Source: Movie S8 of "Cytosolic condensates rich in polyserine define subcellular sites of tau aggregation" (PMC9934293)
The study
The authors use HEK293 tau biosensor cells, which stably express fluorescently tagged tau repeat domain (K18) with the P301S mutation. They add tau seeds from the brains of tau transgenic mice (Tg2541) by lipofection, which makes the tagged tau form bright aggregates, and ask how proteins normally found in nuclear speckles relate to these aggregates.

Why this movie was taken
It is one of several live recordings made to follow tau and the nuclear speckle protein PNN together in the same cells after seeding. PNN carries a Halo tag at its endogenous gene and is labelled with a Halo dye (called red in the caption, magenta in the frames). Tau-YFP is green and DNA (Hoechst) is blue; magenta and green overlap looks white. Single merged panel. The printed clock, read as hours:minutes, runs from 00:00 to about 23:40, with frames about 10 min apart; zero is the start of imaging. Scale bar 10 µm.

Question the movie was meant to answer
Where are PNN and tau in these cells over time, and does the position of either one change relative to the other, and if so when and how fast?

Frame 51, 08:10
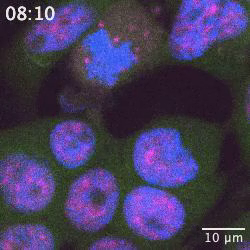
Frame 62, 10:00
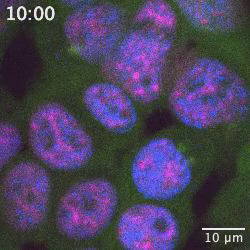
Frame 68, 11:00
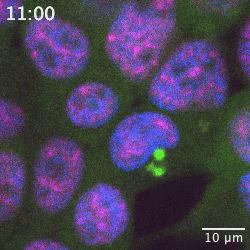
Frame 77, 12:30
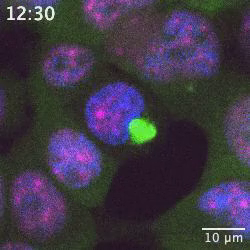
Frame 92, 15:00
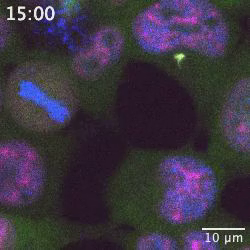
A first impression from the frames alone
PNN leaves a failing nucleus and goes into tau rather than the cytoplasm. At 12:40-12:50 (notes) the inclusion is PNN-poor against a patchy nucleus. At 13:00 DNA is clumped, nuclear PNN is near background and the inclusion has gained PNN; at 13:20 it is pale and the DNA is bare threads. Dividing neighbours fill their cytoplasm with PNN haze (07:50, 14:40, 16:00), but this cell does not. Inference: the barrier failed, by mitotic breakdown or rupture, and the inclusion captured most of the released PNN within 10 minutes. Tau may need access to speckle protein rather than a slow export route.

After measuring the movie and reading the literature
Speckle protein jumps into tau as nucleus collapses
In one cell the nuclear protein PNN left the nucleus and entered a neighbouring tau clump within a single 10-minute frame as the nucleus collapsed; the authors already describe, name and illustrate this event.

What opened the nucleus cannot be tested here: there is no envelope or mitotic marker, one plane, and one frame per 10 minutes. What can be tested is the transfer, and it is real.

A tau inclusion forms from about 10:10 and presses into the nucleus. For about two hours it takes up no visible PNN: its red value stays at 91-103, near what green alone gives, as a PNN-poor inclusion in the same movie shows. Between 12:50 and 13:00 nuclear red falls from 83 to 56 (background 36), the DNA clumps, and inclusion red jumps from 100 to 142 with green unchanged. Focus or scaling would not do this.

The same step occurs with SRRM2, once in S5 (inclusion 30 to 108, nucleus 58 to 7) and once in S3 (31 to 131, 53 to 12). That makes three of three measured collapses, only one of them PNN. It was not seen in sampled frames of S4, S6 and S7.

Several measurements go against the first reader's wording. The inclusion gains only 29% or 47% of the first-frame loss, depending on method, and 31% of all red leaves the plane. The cell does show a weak haze, about 14 against 24-28 in dividing cells. Nuclear red dips about 12-14% a frame before the inclusion gains anything. So 'most captured within 10 minutes' and 'no haze' should be dropped.

That tau needs access, not slow export, holds only in part. A small aggregate beside an intact nucleus is PNN-positive, and in S6 a nucleus dims without collapsing, with bleaching as a confound. Another inclusion stays PNN-poor beside its nucleus, so contact alone is not enough.

The trigger may be failed mitotic entry. In S5 and S3 the SRRM2 speckles smooth out in the last frame before collapse, much as in one ordinary S5 mitosis. But S8 shows no such sign, the S5 values overlap noise, the S3 nucleus is cut by the frame edge, and the S8 DNA never aligns or recovers. Rupture or cell death is at least as likely.

The core finding is not new. The source paper describes rapid (<10 min) bulk movement, calls it nuclear collapse, counts it at 33.3% for SRRM2, and prints this cell in Fig. S3C. What remains is a rough balance, a haze comparison and an untested hint, in two of three events, about what comes just before collapse.

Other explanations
1. Failed mitotic entry as trigger (about 40%).
- For: speckle pattern smooths in the last frame before collapse in 2 of 3 events: S5 frame 108 (p95/median 2.12 to 1.87, Hoechst CV 0.19 to 0.29) and S3 frame 137 (adjacent-nucleus maximum 200 to 97). One ordinary mitosis in S5 shows similar smoothing at frames 105-106 before its cytoplasm fills at 107, though frame 106 is dimmer overall. S8 DNA is thread-like.
- Against: S8, the only PNN event, shows no smoothing (Rcv 0.39 against 0.32-0.42) and Hoechst CV 0.148, within a mitotic neighbour's range. S5 values overlap earlier frames (p95/median 1.73 at 106; Hoechst CV 0.37 at 101). The S3 nucleus moves in focus and is cut off. No plate, division or recovery follows in about 10 h in S8.

2. Rupture or dying cell (about 50%).
- For: DNA remains a fading clump to the end; the inclusion indents the nucleus first.
- Against: no fragmentation is seen; in the same cell system NLS-mCherry compartmentation is unchanged in cells with tau aggregates, a population average.

3. Focus, scaling or bleed-through (under 3%). Green constant; control inclusion flat at 0.36-0.42.

4. Degradation or movement out of plane with modest capture. Not excluded; total red falls 31%.

5. Tau needs collapse for access and has no slow route. Not supported as a rule. In S8 a small aggregate beside an intact nucleus is already PNN-positive (0.54-0.75). In S6 the adjacent nucleus falls 68 to 48 without collapse; Hoechst halves too, so bleaching confounds, but bystanders stay near 70 from frame 64 on. Yet one S8 inclusion stayed PNN-poor beside its nucleus, so contact alone is not enough.

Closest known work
PMC9934293 (source; passages and figures opened). Nearest: same cell, same event, same <10 min timing, with incidence for SRRM2. Left over from this check: the bleed-through floor, the 29-47% first-frame balance, the weak haze, and speckle smoothing one frame earlier in 2 of 3 events.

PMC12934672 (keyword passages opened). Same kind of biosensor cells. Mitosis precedes nuclear tau aggregates in about 20% of cells that form them; NLS-mCherry ratio unchanged in cells with aggregates. It concerns tau entering the nucleus, not speckle protein leaving at collapse.

PMC11329780 (abstract opening only). Nuclear polyglutamine aggregates rupture the envelope; a different protein and compartment.

PMC8243890 (abstract opening only). SRRM2 accumulates in cytoplasm in Alzheimer's disease brain; no timing.

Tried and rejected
- Bleed-through or focus as the cause of the colour change: rejected.
- A near-nucleus gradient of PNN inside the S8 inclusion at frame 80: near 144, far 141, no gradient.
- A prophase sign before the S8 collapse: not found. The test is weak, because a neighbour that enters mitosis at frame 86 also showed no clear change.
- Capture of 'most' PNN in 10 minutes: not supported by either balance.
- Automatic S5 segmentation is unreliable after frame 113 and for some earlier nuclear areas; only the 108-109 step is used.
- Bystander means near 55 in frames 80 and 82 are fragments of the collapsed nucleus.
- S6 frame 64 picked the wrong nucleus and was ignored; frame 44 found no inclusion.

